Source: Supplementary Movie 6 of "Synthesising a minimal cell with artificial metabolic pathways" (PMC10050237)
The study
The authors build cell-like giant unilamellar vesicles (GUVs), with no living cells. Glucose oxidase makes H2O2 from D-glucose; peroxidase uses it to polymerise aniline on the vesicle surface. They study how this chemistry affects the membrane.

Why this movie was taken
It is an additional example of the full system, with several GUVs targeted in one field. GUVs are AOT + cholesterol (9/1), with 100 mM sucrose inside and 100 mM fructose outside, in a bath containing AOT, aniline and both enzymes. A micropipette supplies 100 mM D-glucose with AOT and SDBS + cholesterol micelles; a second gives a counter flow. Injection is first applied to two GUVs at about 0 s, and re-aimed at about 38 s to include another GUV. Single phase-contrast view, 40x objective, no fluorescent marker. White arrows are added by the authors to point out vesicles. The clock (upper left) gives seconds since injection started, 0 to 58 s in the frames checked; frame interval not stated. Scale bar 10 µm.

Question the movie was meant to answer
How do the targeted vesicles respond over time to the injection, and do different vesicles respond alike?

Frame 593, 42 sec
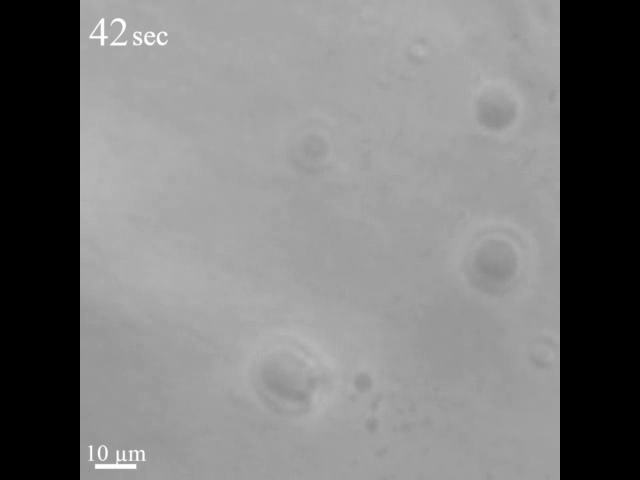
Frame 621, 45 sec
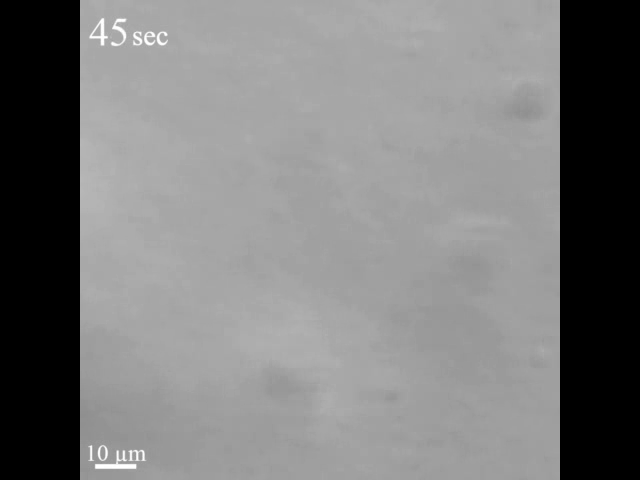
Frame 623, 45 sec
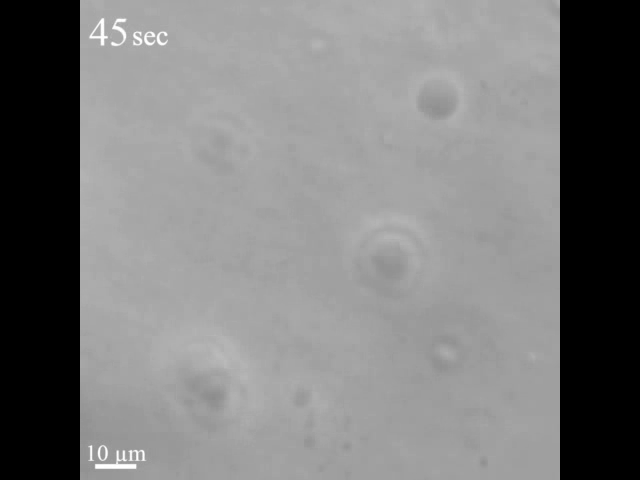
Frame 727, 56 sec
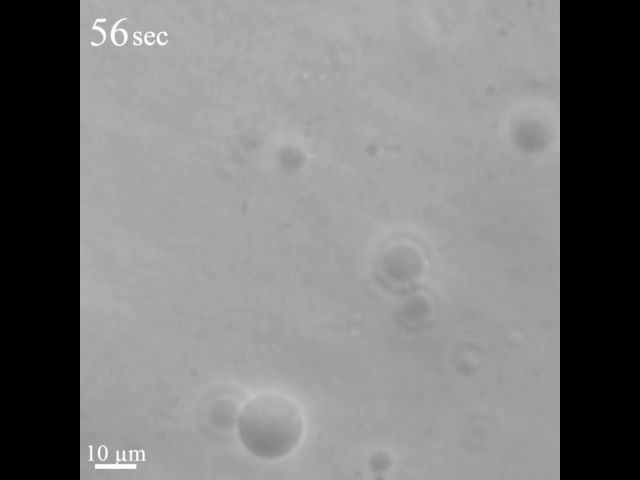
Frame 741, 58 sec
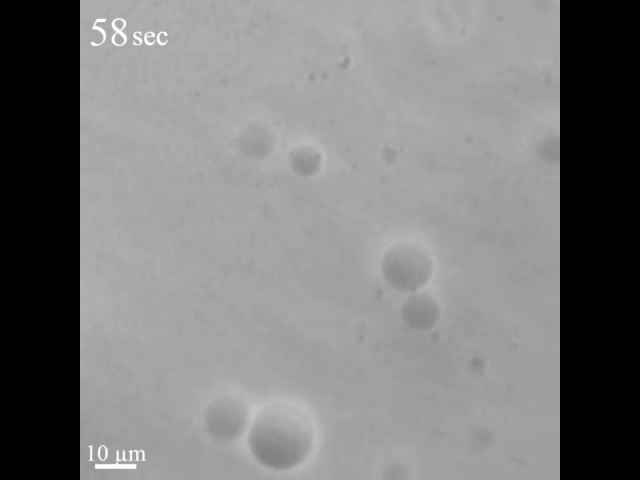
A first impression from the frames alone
A division product buds again soon after the first split. Seen: after separating from its sister by about 37-45 s, this round product shows two dark patches at 45 s, two lobes by 47-50 s and two spheres of about 9.2 and 7.6 µm with a clear gap by 58 s. The second shape change comes roughly 14-18 s after the first pair was resolved, against about 25 s for the first response. The second split is less equal. Inference: it shows at least two successive rounds in one lineage, with a shorter interval because reagents, surfactant or polymer are already present. The roughly one-quarter volume gain suggests inflation partly refills the product between rounds. Fission in the second round is not proven.

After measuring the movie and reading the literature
Synthetic-cell daughter vesicle divides again under renewed feeding
A bubble-like artificial cell split in two, was fed again, and one of its halves split a second time within about 25 seconds, as the authors themselves state for this movie.

What cannot be tested comes first: the files hold no dye or bleaching that would prove fission, and no record of dose at each vesicle that would explain timing.

What is seen is real. The mother vesicle, about 11 µm across, splits at 33 s into products of about 9.3-9.8 µm. The inner one is a single round body in sharp frames to about 42 s. After a defocused stretch and a stage move, it shows two lobes at 47 s. The lobes touch at 52 s and stand about 4.8 µm apart at 58 s, with diameters of 8.5-9.5 and 7.1-7.6 µm. This is one lineage. One of its two first products splits again; the sister, not targeted, stays single until it leaves the field. A drifting vesicle is very unlikely: no comparable body lies within 75 px in six frames before defocus. The '45 s patches' are unsafe, since rings also surround an undivided neighbour.

The cause is inferred. The authors re-aimed the injection at about 38 s. A neighbour first seen at 37 s also split by 58 s, its lobe appearing at about 51-52 s. Earlier division is therefore probably not needed for a response of this speed, though the neighbour's exposure before 37 s is unknown. Hand-set dose and position are enough to explain the timing. Against my reading, the daughter's lobes are clear 4-5 s before the neighbour's, and the second interval is shorter in three of four lineages: here, Movie 3 (46 then 21 s) and Movie 4 (about 18 then 13-17 s). Movie 2 goes the other way (26 then 31 s). Priming is neither shown nor excluded. The volume gain is 4-22% by circle fits and 15% by masks, within focus error, so refilling is not shown here.

A second division recurs clearly in three of five other movies (2, 3, 4). In Movie 5 the lineage could not be resolved. Cholesterol-free Movie 1 does not divide.

The source paper states this event for this movie, plots the same two-round course with volume recovery in Fig. 5, and shows more unequal splits in later generations in Supplementary Fig. 6. Three-generation vesicle proliferation with other chemistry was published earlier (PMC4598553). The finding is true, intended by the authors and already reported. Only the interval comparison is left, and this movie cannot settle it.

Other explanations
1. Separate vesicle drifting into overlap: about 2%. No candidate in any of 6 frames checked.
2. Third compartment already present after the first split: about 5%. For: lobes are first clear on refocusing. Against: one round body in sharp frames 553-587.
3. Lobes still joined by an invisible tether at 58 s: about 15%, overlapping with the best explanation; not testable here.
4. Shorter second interval because the lineage was primed: about 20%. For: here 33 then 25 s; Movie 3 46 then 21 s; Movie 4 about 18 then 13-17 s; the daughter's lobes are clear 4-5 s before the neighbour's. Against: Movie 2 26 then 31 s, so shorter in 3 of 4 lineages including this one; the sister with the same history did not divide in view; the lower vesicle, injected from 0 s, finished no sooner than the neighbour (58 s).
5. Inflation refilling the product: fits the sucrose/fructose design and Fig. 5b, but not measurable here, as diameters scatter by 1 µm with focus.

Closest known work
PMC10050237 (source, opened) is nearest: the same event in this very movie; what it leaves undiscussed, in the passages I read, is only the interval.
PMC4598553 (opened): DNA-containing giant vesicles over three generations by fusion with feeder vesicles; granddaughters too, different chemistry and staged stimuli.
PMC8252472 (opened): division and regrowth of phase-separated GUVs; different mechanism.
PMC6336860 (not opened, abstract only): budding and division linked to phospholipid synthesis.
The group's earlier AOT + cholesterol/polyaniline paper (reference 23) was searched for by what I believe is its title and not found in PMC.
Left as new: nothing beyond an untested interval comparison.

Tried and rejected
Drift-in vesicle. Repeated frames as cause (none within 553-741). Whole-field correlation of the stage move failed because static shading dominates. Failed or defocused circle fits at 101 (mother), 735 (lobe A, right B), and 645 and 677 (lobe B) were not used. Masks underestimate size, used for ratio only. Movie 5 was counted as a repeat in my first draft and is withdrawn after a closer look.

